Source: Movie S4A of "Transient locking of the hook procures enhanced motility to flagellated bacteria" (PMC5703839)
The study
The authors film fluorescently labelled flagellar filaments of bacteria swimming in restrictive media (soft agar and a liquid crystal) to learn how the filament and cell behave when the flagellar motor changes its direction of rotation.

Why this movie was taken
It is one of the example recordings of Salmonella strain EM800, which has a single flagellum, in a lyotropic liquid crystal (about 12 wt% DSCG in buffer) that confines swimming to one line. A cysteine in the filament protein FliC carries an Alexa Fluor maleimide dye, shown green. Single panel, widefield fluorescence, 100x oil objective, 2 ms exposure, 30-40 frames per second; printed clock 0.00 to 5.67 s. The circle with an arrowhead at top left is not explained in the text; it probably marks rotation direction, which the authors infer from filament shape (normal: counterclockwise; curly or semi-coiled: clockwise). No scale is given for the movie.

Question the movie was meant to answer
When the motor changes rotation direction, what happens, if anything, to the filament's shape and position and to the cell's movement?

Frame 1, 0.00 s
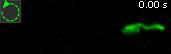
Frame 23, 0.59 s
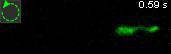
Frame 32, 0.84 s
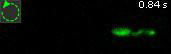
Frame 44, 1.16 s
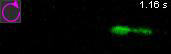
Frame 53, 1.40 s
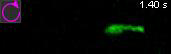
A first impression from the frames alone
The body itself weaves sideways every ~1.2-1.5 s, through both marker changes and probably through the pauses. The notes describe the filament swinging from flank to flank. The contact sheets suggest that the body centre also moves, by roughly a tenth of a body length either way. It is furthest to one side near 0.9, 2.1, 3.6 and 5.05 s, and to the other near 0.2, 1.4, 2.95, 4.5 and 5.6 s (positions read by eye). A half cycle takes about 0.5-0.8 s in both phases but covers roughly twice the axial distance in the faster phase. The rhythm therefore seems set by time, and a wavy track in the liquid crystal would instead fix the distance. The body also seems to drift sideways while forward travel is stalled (about 0.97-1.13 s and 5.10-5.26 s). Body counter-rotation producing a helical path is the obvious cause, but it should slow when the filament stops and reverse when the motor reverses. Both marker changes fall close to the same sideways extreme. A reversed roll would retrace its path there and be hidden in this projection, or the extreme could be the reversal itself. A slow elastic response of the liquid crystal, or stage motion, could also contribute.

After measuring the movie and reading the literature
Cell roll may flip at motor switches
A one-flagellum Salmonella cell weaves from side to side, most likely because it slowly rolls as it swims, and in this movie the weave is fitted better if the roll turns back near each of the two motor switches than if it runs steadily through them.

A bacterium driven by one rotating filament must have its body turn the opposite way. If the body sits off axis, that slow turning looks like a weave in a flat image. Roll handedness itself cannot be seen here: depth cues were inconclusive, so everything about roll sense is inference.

The weave the first reader described is real. The body centre swings 4-5 px peak to trough against 0.15 px of noise, at the times given, and body angle and filament swing with it.

Whether it runs steadily through the switches is doubtful. In this one cell, both sideways peaks near the two switches are smaller than the two mid-run peaks. A rolling-cell model with reversed sense fits the body at 0.276 px against 0.559 for unchanged sense, and the filament at 0.381 against 0.884; five sham switches give no preference. The important limit is timing. If the turn must lie within 0.1 s of the printed marker, the filament still favours reversal (0.392 against 1.106) but the body does not (0.639 against 0.614). The body turn comes earlier, around the stall, so elastic recoil or an early switch are both possible. Body angle is neutral when amplitude is free.

Other cells give mixed support. In S4C (8 switches) drift direction follows motor state in 9 of 9 intervals for the filament and 7 of 9 for cell angle, beyond circular shifts of the marker (p=0.034 and 0.010). In S4B (2 switches) the preference is modest (0.303 against 0.373). Counting sign changes of filament slope within 0.3 s, only 7 of 12 switches in the three cells flip. The filament changes shape at the same moments, which could move its centroid.

The idea that time rather than distance sets the rhythm is not established. With reversal allowed, one distance per turn fits S4A better than one time rate, but S4B turns once per about 23 px counterclockwise and 45 px clockwise. I therefore withdraw any rule of equal distance per turn. A static wavy track fits poorly in both.

The source paper attributes the slow swing to body rotation and plots it for one cell. Fig. 5, Fig. 6 and Fig. S4 do not show body roll across a switch. Body counter-rotation and wobble are established in Salmonella, and reversal with the motor is expected from torque balance. What remains is a modest, suggestive single-cell record, which might serve as a check on motor direction that does not rely on filament shape.

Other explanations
1. Same roll sense through both switches: worse fits in S4A, but equal for the body if the turn is tied to the marker (0.614 vs 0.639); about 20%.
2. Static wavy track in the liquid crystal: one wavelength without reversal fits worst in S4A (1.166, 1.823) and poorly in S4B (1.058); about 2%.
3. Stage or frame drift: no stationary object to test; body angle swings too and the filament lags, which whole-field drift cannot give; about 2%.
4. Filament shape change moving the centroid at switches: could produce part of the S4B and S4C result, where the body hardly weaves; in S4C the cell outline is 61.7 px CCW and 58.5 px CW; less able to explain the S4A body. About 15% as the main cause of the switch-linked turns outside S4A.
5. Elastic recoil at the stall: for: the S4A turn falls near the stall; not separable with two switches; about 10%, may add to reversal.

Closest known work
Nearest opened: PMC5703839 (source): same strain and medium, slow swing attributed to body rotation. PMC6126814 (opened at passages): Salmonella body counter-rotation and wobble, and distance per body turn; peritrichous, population averages, no switch analysis. PMC5711944 (opened at passages): filament and body rotation of opposite sign; body rate not measurable there. PMC7326100 (opened at passages): reversals without motor switching. PMC7522084 and PMC3917375: searched inside, no match. PMC10866024: search opening only. The authors' 2015 Biophys J paper was not found in the search. Left as new: only the single-cell record suggesting roll reversal at switches within a forward run, which torque balance already predicts.

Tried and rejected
Equal distance per body turn in both motor states: fits S4A, fails in S4B; withdrawn. Focus, flux and skew as depth cues: inconclusive. Filament lag as a sign of roll sense: drag alone could give it (inference). Turn timing near switches by circular shift: S4A p=0.40 body, 0.10 filament; S4B p=0.09; only S4C p=0.017. Body angle with free amplitude: neutral. First local fits stuck; repeated globally. S4B body centre: drift with no detected extremes.

